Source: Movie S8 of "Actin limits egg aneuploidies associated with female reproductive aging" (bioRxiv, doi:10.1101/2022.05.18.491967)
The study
The authors work with mouse eggs arrested in metaphase II and ask whether F-actin has a role in how sister chromatids behave when the cohesin that links them is reduced, as happens with maternal age. They combine drugs acting on actin or microtubules with TRIM-Away, in which an injected antibody and the ubiquitin ligase TRIM21 send a chosen protein for degradation.

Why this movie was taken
It is the second example of one condition. A live egg from a young mouse, expressing TRIM21, was treated with Cytochalasin D (label CytoD) to disrupt F-actin and then injected with a low dose of antiserum against the cohesin subunit Rec8, to degrade Rec8 only partially. DMSO-treated eggs, filmed separately, are the control. Magenta is H2B-mRFP, marking chromosomes; the grey background is not explained. Spindle and F-actin are not labelled. Single panel; confocal stacks of about 40 µm in 1.5 µm sections, every 5 min, clock 0 to 180 min. Scale bar 10 µm.

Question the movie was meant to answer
How do the chromosomes' arrangement and position change, if at all, over three hours with F-actin disrupted and Rec8 partially degraded?

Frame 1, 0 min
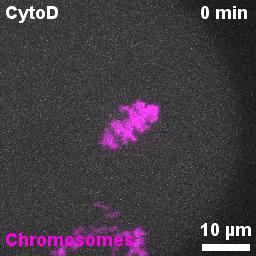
The egg is holding its chromosomes in a metaphase II plate, balanced between spindle microtubules that pull sister kinetochores toward opposite poles and the Rec8 cohesin that ties the sisters together. In a normal mouse egg about 20 sister-chromatid pairs wait this way until fertilization. Cytostatic factor keeps the anaphase-promoting complex in check, so separase stays inactive and the remaining cohesin, mainly near the centromeres, is spared. F-actin fills the cortex and also runs through the spindle, and its contribution is what Cytochalasin D tests. TRIM21 and the low antiserum dose should remove part of the Rec8, imitating the weakened cohesion of aged eggs without ordinary anaphase activation. The frame cannot show how much Rec8 is left.

At time zero, H2B-mRFP marks a single band roughly 15 µm long and 5 µm wide, so most chromosomes are still gathered at the presumed spindle equator, with the unseen spindle axis running across it. The band is lumpy, and a small mass projects from one side, perhaps a slightly misaligned chromosome or an arm; individual sisters cannot be resolved. The separate, more diffuse chromatin at the edge of the field is probably the first polar body's, left from meiosis I.

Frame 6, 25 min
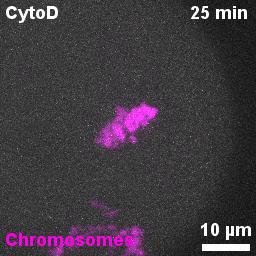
The egg still holds most of its chromosomes at metaphase, but one small piece of chromatin has now left the plate. The main band keeps its length of about 15 µm and its orientation, so the sisters are not parting together as they would if separase had been activated. Until 20 min the chromosomes only shift within the band, and a bump on one face appears and shrinks, as expected when kinetochore microtubules keep pulling on attached pairs.

At 25 min a body under 2 µm across sits just off the opposite face, the one toward the presumed polar body, with a narrow gap behind it. Its size would suit a single chromatid whose remaining Rec8 no longer resisted the pull toward its pole, but no matching sister can be identified. It could equally be an intact pair drifting off the plate or an arm still joined outside the focal plane. One frame cannot show whether it will stay away, or whether actin loss contributed.

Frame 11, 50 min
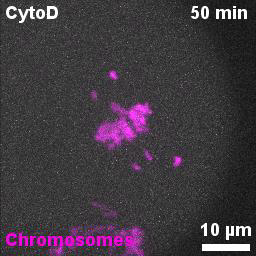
Cohesion is now probably failing at several chromosomes, one after another, so chromatids escape to both sides while most of the plate holds. The body seen at 25 min keeps moving away, about 5 µm in 20 min, so a still-joined arm is now unlikely. A second leaves the opposite face by 40 min as the plate loosens and widens; by 45 min five small bodies lie outside it, two on one side and three on the other.

Departure in both directions along the presumed spindle axis fits sisters pulled apart by kinetochore microtubules once too little Rec8 resists, though sister pairs cannot be matched. Their staggered timing argues against separase-driven anaphase. Some bodies nearly stop by 50 min, roughly 8-11 µm from the plate's centre, perhaps near the poles, while one covers about 5 µm in the last 5 min. Such movement evidently continues after Cytochalasin D treatment; whether actin loss hastens it requires the DMSO eggs.

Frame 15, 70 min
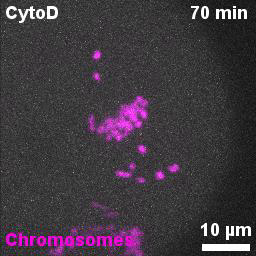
The egg keeps losing chromosome pieces from a plate that still holds, probably as cohesion fails at further chromosomes while the rest keep enough Rec8 to stay under balanced tension. Release is not one-way even now: by 55 min a faint body opposite the presumed polar body is most simply tracked about 3 µm back toward the plate, and by 60 min only one of the two small bodies there is still separate. The total changes little until 60 min, then rises to about nine by 70 min: two beyond one face, six beyond the other, and an elongated piece just off one end of the plate. The remaining band is about 13 µm long, with its lumps more distinct.

The outermost bodies on both sides now lie about 14 µm from the plate centre, so the 8-11 µm stop I suggested was no endpoint, at least for the leading one opposite the presumed polar body. In other mouse eggs this is close to a half-spindle length. Bodies on the crowded side spread sideways, perhaps across a broad spindle pole. The two-to-six imbalance leaves sister separation unproven: partners could remain in the plate or out of focus, or some bodies could be intact pairs.

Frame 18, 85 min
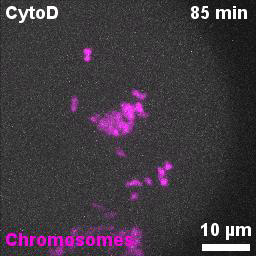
The egg's plate keeps coming apart: pieces that stayed near the equator are now giving way, while those released earlier gather near the presumed poles. The elongated piece beside the plate barely moved for 10 min, then travelled about 5-6 µm toward the two-body pole in the last 5 min. Such a delay and jump suggests balanced tension that was suddenly lost, probably as residual Rec8 yielded. In the same 5 min a faint body appeared beyond the opposite face, where the plate had bulged. The two could be sisters, though neither can be traced to a shared pair.

The leading two bodies close from over 4 µm apart to nearly touching, and an inner body on the crowded side joins two others, as microtubules converging on poles would produce. Most outer bodies lie about 14-17 µm from the plate's centre, supporting a pole there. The remaining plate is now a compact mass with a ragged end, from which one piece has detached, though it had nearly separated and rejoined earlier.

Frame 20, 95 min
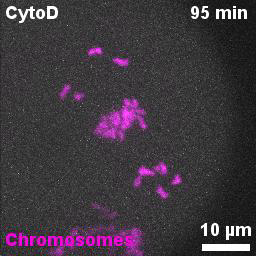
The egg is now sending chromosome pieces to both poles in more even numbers, though its plate is still not dividing as a whole. The piece that had come off the plate's ragged end travels about 6 µm toward the two-body pole in 5 min, then under 2 µm in the next 5. A small one at the other end also breaks free, moving about 3 µm and then about 2.5 µm. Fast release followed by slowing, clear in the first of these, suggests a sudden loss of balanced tension, probably as Rec8 yields, then poleward transport near its end.

The faint body beyond the opposite face leaves the gap by 90 min, probably having joined the crowded group. With about four or five bodies now against five or six, the earlier two-to-six imbalance was partly a matter of timing, which makes sister separation more plausible, though still unproven. The outer bodies shift among themselves without dispersing, as if held at a broad pole. The remaining plate stays at the equator, with more distinct lumps and projections, so some pairs probably still keep enough cohesin.

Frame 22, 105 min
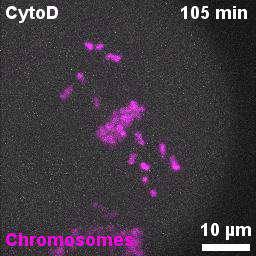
The egg keeps losing chromatids from its plate, while some that had already left turn back, so reaching a pole does not fix their position. An elongated piece breaks off the plate by 100 min but moves only about 1 µm in the next 5. By 105 min a fainter body has left a bulge on the opposite face. They leave sites several µm apart along the plate, so they are probably not sisters.

On the side toward the presumed polar body, at least two bodies move roughly 2-4 µm back toward the equator, if I am tracing them correctly, while one there goes about 4 µm outward; on the other side a body has moved about 4 µm outward since 95 min. This weakens my picture of bodies held at a broad pole. Lone chromatids probably lose and remake kinetochore attachments, since no sister tension stabilizes them. Clumps also resolve into smaller bodies, giving about six against seven, though splitting could partly reflect separating neighbours. The compact remainder still holds the equator.

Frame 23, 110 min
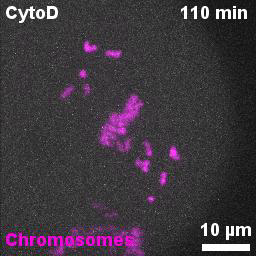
The egg releases chromatids slowly as well as abruptly, and its plate is still loosening at one end. The two pieces freed by 105 min now travel in opposite directions: the faint one moves about 4 µm to join the loose group on its side, and the elongated one about 3 µm toward the presumed polar body. The elongated piece's hesitant start suggests that, after leaving, it was still weakly tied or poorly attached until kinetochore microtubules gained hold.

A dim, two-lobed mass now lies against the plate's polar-body-facing side, almost separate from it. Rec8 may be yielding in another pair or two, but the mass could instead be a free body returning from about 3 µm away.

Outer bodies on that side rearrange too much to match one by one, and two or more now touch, consistent with unstable attachments. Several chromosomes still hold the equator in a narrower, bent band about 12 µm long, so cohesion loss remains piecemeal.

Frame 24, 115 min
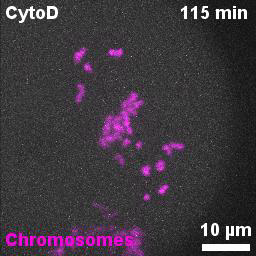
The plate is breaking up further on its polar-body-facing side, where two or three small chromatin bodies now lie free. The dim, two-lobed mass that sat there at 110 min has gone. In its place are one small body just off the plate, a second about 2.5 µm along from it and slightly further out, and a faint one about 3 µm toward the presumed polar body. This favours pieces being released over a single body returning, probably as Rec8 yields in another pair or two, although the second could be the nearby elongated piece drifting back about 2 µm.

That side now holds about eight bodies against four or five opposite, where two neighbours seem to have come together. So the imbalance has reopened, and each release is not obviously matched by a sister leaving the other way.

The remaining chromosomes still span about 12-13 µm of equator, but they have loosened into two clusters joined by a thin neck, with individual arms showing. Fewer pairs are probably under balanced tension, yet the egg still shows no synchronous anaphase.

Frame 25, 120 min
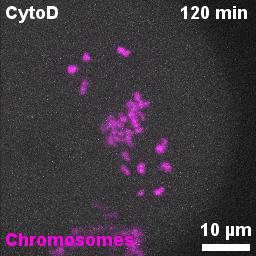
The egg's remaining plate is loosening from within, with little sign of new release over these 5 min. Its chromosomes still span about 12 µm of equator, but the larger cluster spreads from roughly 6 to 8 µm across. A cleft now runs beside a rod-shaped chromosome that lines up with the smaller cluster. Individual arms and gaps show more clearly, so fewer pairs are probably held in register by balanced pulling on both sisters, though none clearly divides here.

On the polar-body-facing side, two bodies now lie in line off the plate. The simplest tracking has each moving about 2.5-3 µm outward, as poleward pulling by kinetochore microtubules would produce. The other small body near the plate is no longer separate; it may have rejoined the plate or merged with a neighbour, so its release at 115 min may not have been lasting. That side holds about seven bodies against four opposite, and the outer ones only rearrange by a few micrometres, consistent with unstable attachments.

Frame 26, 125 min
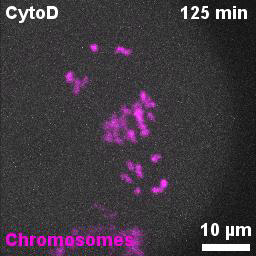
The egg's remaining plate is opening up further, while the inner free chromatids on the polar-body-facing side move away from it together. A gap about 2 µm wide now separates the rod-shaped chromosome from much of the larger cluster, and the piece at the plate's far end is almost detached. A small, faint body lies about 1 µm off the rod, where an arm-like projection was before, so it may be a newly freed chromatid. Rec8 is probably yielding in more pairs, but no matching sister leaves the opposite face.

By the simplest tracking, four of the seven free bodies on the polar-body-facing side move outward about 2-3.5 µm, leaving clear space beside the plate. This strengthens the case for poleward pulling by kinetochore microtubules, although one neighbour hardly moves. Opposite, a rod has become V-shaped and touches another body. Mouse chromosomes have their centromeres near one end, so the V could be a still-joined sister pair, or simply two overlapping chromatids.

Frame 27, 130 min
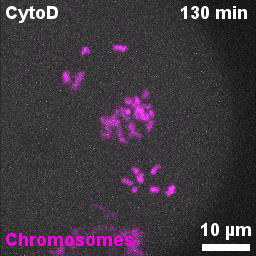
The egg's free chromatids on the polar-body-facing side keep creeping poleward, but they are not yet collecting at one distance from the plate. Two of the inner bodies move another 1.5-2.5 µm outward, and the outermost one goes about 2 µm further, while the rest barely shift. Measured along the presumed spindle axis, the group stays about 7 µm deep, roughly 11-17 µm from the plate's centre. That fits poleward pulling acting on some chromatids and not on their neighbours, and leaves open whether they share a pole. Two touching bodies there now lie over 3 µm apart, so they were neighbours without a firm link.

The plate rearranges without clear new release, although a small piece at its far end is almost detached, and the count stays at about seven against four. The gap beside the rod partly closes, and the faint body near it is no longer separate, so my suggestion that it was newly freed is weakened. Several rod-like chromosomes now extend toward the polar-body-facing pole, probably under uneven pulling with weakened cohesion. The V opposite has straightened into a rod, leaving its identity unresolved.

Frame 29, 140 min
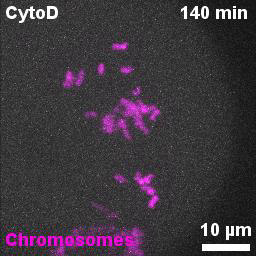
The egg now releases chromatids mainly toward the pole opposite the presumed polar body, so the earlier imbalance is closing. By 135 min two new bodies lie beyond that face, if an enlarged mass in the outer group is two earlier bodies touching. One then moves about 2.5 µm outward, while the fainter drifts about 3 µm back toward the plate's end, so its hold on a pole is probably weak. By 140 min a projection from the plate appears to have detached and moved nearly 5 µm outward, and another piece sits just off the face. These could be partners held back when earlier chromatids left the other way, but no pair can be matched.

On the polar-body-facing side, most bodies gather into a touching chain, fitting transport toward a shared pole.

The remaining plate is splitting into a rounded clump, a rod about 4-5 µm long and a larger cluster. The rods slant toward the polar-body-facing pole, probably under uneven pulling as more Rec8 yields.

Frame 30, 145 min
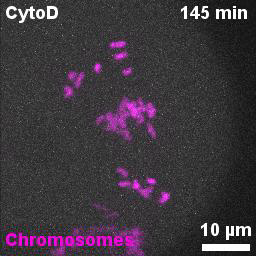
The egg has now released chromatids to both poles in nearly equal numbers, and one more is leaving the plate. On the side opposite the presumed polar body, the piece just off the face is no longer there; by the simplest tracking it moved nearly 5 µm outward while the body ahead moved about 3 µm, with the leading one almost still. That again fits poleward pulling that weakens near the pole. The enlarged outer mass there parts into two about 3 µm apart, supporting my reading of touching neighbours. About seven bodies now face six or seven, still without traceable sisters.

Toward the presumed polar body, the touching chain comes apart, so no firm link held it. A slanted rod about 3 µm long now lies just off the plate on that side, probably as Rec8 yields in another pair.

The clump, rod and cluster join again, so their split at 140 min was not lasting; the faint body at the plate's end probably rejoined too.

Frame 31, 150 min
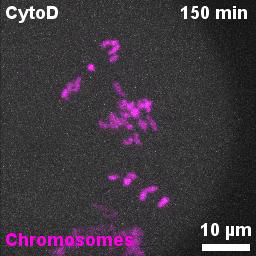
The egg is now giving up chromatids from both faces of the plate within the same 5 min, probably as Rec8 yields at more pairs. Toward the pole opposite the presumed polar body, a rod about 3 µm long stands almost clear of the plate, near an earlier projection. On the other face, a two-lobed piece has come off, leaving a gap of about 1-1.5 µm. They leave roughly facing parts of the plate, which would suit sisters parting, but the two lobes may be two chromatids or a still-joined pair, so no match is possible.

The slanted rod released at 145 min instead returns about 1 µm toward the plate and lies beside a parallel rod, so that release was premature or incomplete.

The older free bodies change neighbours by a few micrometres. Three farthest from the polar body gather into a hook, and by the simplest tracking the innermost moved about 4 µm to join it, consistent with continued poleward pulling. The plate's remainder still spans about 12 µm, with more gaps.

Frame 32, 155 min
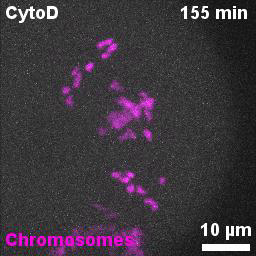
The egg is shedding more chromatids toward the presumed polar body, again unevenly, so Rec8 is probably still yielding pair by pair. One of the two parallel rods now stands alone about 2 µm further out, while the other seems to have drawn back against the plate. This could be sisters separating, but two neighbouring chromosomes would look the same. A faint piece at the plate's far end has also detached. The two-lobed piece stays separate but slips about 1 µm back, and the rod on the opposite face, now clear of the plate, barely advances, so neither seems firmly pulled poleward yet.

Among the older chromatids, clusters at both poles resolve into single bodies, now about seven or eight per side. Toward the polar body a curved pair no longer holds together, and a small dim body appears apart from the others, where I cannot trace its origin. The pair probably only touched. The plate has shrunk to about 10 µm, part of it a hazy mass whose chromosomes are perhaps moving or out of focus.

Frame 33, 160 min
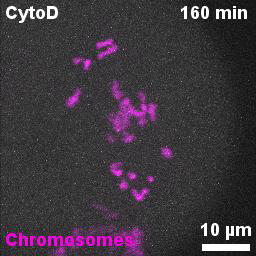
The egg's microtubules have probably now gained a firm hold on the rod freed toward the presumed polar body. After standing alone at 155 min, it is most simply tracked about 5 µm outward and sideways in 5 min, now as a rounded body. Such a delay and then a jump recalls earlier releases. An outer chromatid returning nearly 6 µm is a less likely alternative.

Other recent releases are less settled. The two-lobed piece has become compact and stays within about 1 µm of its position, while the faint piece slips about 2 µm toward it. On the opposite face, the rod I called clear of the plate now meets it end-on, so its release was incomplete or was reversed.

Older chromatids regroup at both poles, including a V near the polar body that could be two touching neighbours. The remaining plate still spans about 10 µm, but a rod about 3-4 µm long is nearly separate at one end, so residual Rec8 is probably still yielding piecemeal.

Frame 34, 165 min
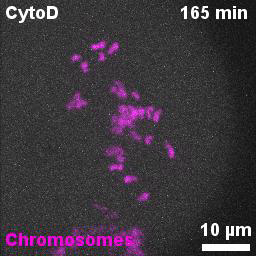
The egg is letting chromatids go from both faces of its plate again, probably as residual Rec8 yields at several more pairs. The rod that met the plate end-on at 160 min now lies about 1.5 µm clear of it as a broader, two-lobed piece, and a neighbouring projection has also come free. Both face the pole opposite the presumed polar body. On the other face, a faint rod and a compact body lie just off the plate. The simplest tracking gives one shifted earlier release and one detached projection about 3-4 µm out.

The older chromatids toward the polar body now string out along the axis instead of clustering, with a bent, faint mass 3-4 µm off the plate. It could be recent releases moving outward or pole-side bodies returning, so gathering there is again temporary. The V has not persisted and the opposite hook resolves into three bodies, favouring touching neighbours. A lone body on the hook's side, but well over 10 µm from it and off the plate's end, becomes three-armed, perhaps by overlap.

The remainder stays equatorial, with a row of short rods at one end.

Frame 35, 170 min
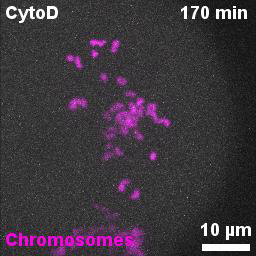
The egg's plate is now coming apart along much of its length, probably because few chromosome pairs keep enough Rec8 to balance the pull from both poles. The bright core has shrunk to about 6 µm across. At one end, the row of short rods has become a bent chain almost separate from the core. Its tip is quite possibly a body returning about 6 µm from the polar-body side, because the chain gains chromatin while that flank of the egg loses about one body's worth. At the other end, the chromatin has loosened into faint masses.

Opposite the presumed polar body, the two-lobed piece is most simply tracked splitting into two bodies, nearly 4 µm apart and each about 2.5-3 µm further out. Two chromatids travelling to one pole would explain this better than a joined pair. A smaller body stays just off the plate.

On the other side, the one body left on that flank moved about 3.5 µm, outward or sideways depending on which one it was, and the bent mass broke into two or three faint pieces. The three outer bodies along the axis became two, by merging or by one returning. The three-armed body now shows two lobes, favouring overlap.

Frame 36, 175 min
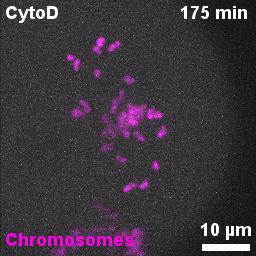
The egg's plate end is still being rebuilt as much as lost: the bent chain breaks, but most of it stays at the equator, so a few pairs there may keep enough Rec8 to hold. A two-lobed piece remains close against the core, while a rod most simply tracked from the chain's tip lies over 3 µm away, about 2 µm further toward the presumed polar body. The flank it enters regains about the chromatin it had lost by 170 min, so the rod could well be a free chromatid that visited the equator and left again, rather than a new release.

Opposite the presumed polar body, two narrow rods line up end to end, pointing poleward from the plate's flank. They probably formed from the body just off the plate and part of the loosened chromatin beside it, so one may be an earlier release slipping sideways. The former three-armed body opens into two rods, again favouring overlap.

Toward the polar body, two inner bodies move about 2 µm outward as an outer one returns over 2 µm, so poleward pulling and unstable attachment still coexist. A compact core about 6 µm across persists.

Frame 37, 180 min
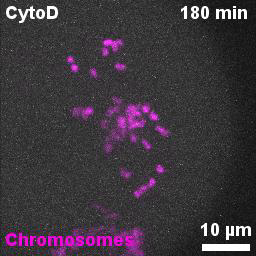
The egg's last compact core is now loosening, probably because still fewer pairs keep enough Rec8 to balance the pull on both sisters. The core still spans about 6 µm, but gaps split it into three or four joined clumps. The two-lobed piece beside it resolves into two bodies just over 2 µm apart at the equator, either parted sisters or separating neighbours.

Poleward movement continues in both directions: one body moves about 3 µm away from the polar body, and another a similar distance toward it. The end-to-end rods instead slip about 1 µm back, so their hold is weak. Several bodies drift sideways together by about 1.5 µm, so some movement may belong to the spindle itself.

Over three hours, the plate has become scattered chromatin, roughly seven to nine free bodies on each side counting those just off the core, without synchronous anaphase. Poleward movement evidently persists after Cytochalasin D, probably on microtubules. Kinetochore pulling is the likeliest form, but DNA without kinetochores can also travel poleward in mouse eggs at anaphase II (PMC2664963). Whether actin loss hastens separation needs the DMSO eggs.

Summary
In this metaphase II egg, spindle microtubules pull sister kinetochores toward opposite poles, and Rec8 cohesin resists by holding the sisters together. With Rec8 partly degraded and F-actin disrupted, this balance failed bit by bit rather than in a synchronous anaphase. At 0 min the chromosomes formed one compact plate about 15 µm long. The first body left at 25 min, with about the chromatin expected of one chromatid in forty, and five lay outside the plate by 45 min, on both faces. By 95 min four or five bodies faced five or six, mostly 10-17 µm from the plate's centre, while many chromosomes still held the equator. From 110 min the plate loosened into clusters and rods as release continued, and by 155 min seven or eight bodies lay on each side. By 180 min a loose core about 6 µm across remained, and more than half of the visible chromatin lay outside the main remnant. Sister separation as Rec8 yielded at individual pairs is the likeliest explanation, followed by poleward movement on unstable attachments. Neither Rec8, spindle nor sister identity was visible.

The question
The chromosomes changed greatly: a single aligned plate became a small equatorial remnant with chromatin scattered toward both presumed poles. The loss was staggered, two-sided and often reversible, with bodies turning back or changing neighbours. The movie answers the descriptive question clearly: compare 0 min with 95, 125, 155 and 180 min. It only partly shows that sisters separated, because no pair could be traced and some bodies may be intact pairs or overlapping chromatids. It cannot by itself show whether F-actin loss hastened the scattering. The DMSO egg in Movie S5 points that way: only one or two bodies were free in any frame measured, holding about 6% of the chromatin at most, and its plate was whole again at 180 min. The other Cytochalasin D egg (Movie S7) also scattered widely, though mostly after 100 min. These are single eggs. In separate work, Cytochalasin D alone slowly split some sisters and accelerated scattering when REC8 was degraded by another method (PMC12618256), so Rec8 loss need not be the only cause of release here.

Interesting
1. Freed bodies left unevenly at first, two against six at 70 min and four against seven at 125 min, then evened out by 145 min. One sister may be held back, or intact pairs may leave first. Confidence is low, because touching bodies confuse counts. Labelling kinetochores and filming faster would let sisters be matched.

2. Several bodies seemed to return 2-4 µm toward the equator (55, 105, 175 min), and one may have come back about 6 µm and left again (170-175 min). Lone chromatids may lose and remake microtubule attachments without sister tension; in mouse eggs, single chromatids do correct their attachments but misalign more readily when Aurora B/C is inhibited (PMC11442388). Confidence is moderate that reversals occur, low on their cause. Imaging kinetochores with microtubules, with and without Aurora kinase inhibition, would test this.

3. Outer bodies stopped gathering at a point and spread along an arc about 14 µm wide opposite the polar body at 155 min, and some lay 17-19 µm from the plate's centre. In another Cytochalasin D egg, with microtubules stabilized and labelled by SiR-Tubulin (Movie S17), the spindle was about 26 µm long and 10 µm wide. Such a spread could reflect a broad or splayed pole, possibly altered by actin loss, or chromatids outside the spindle. Confidence is moderate for the spread, low for its cause. Labelling microtubules and pole proteins in Cytochalasin D and DMSO eggs would distinguish these.

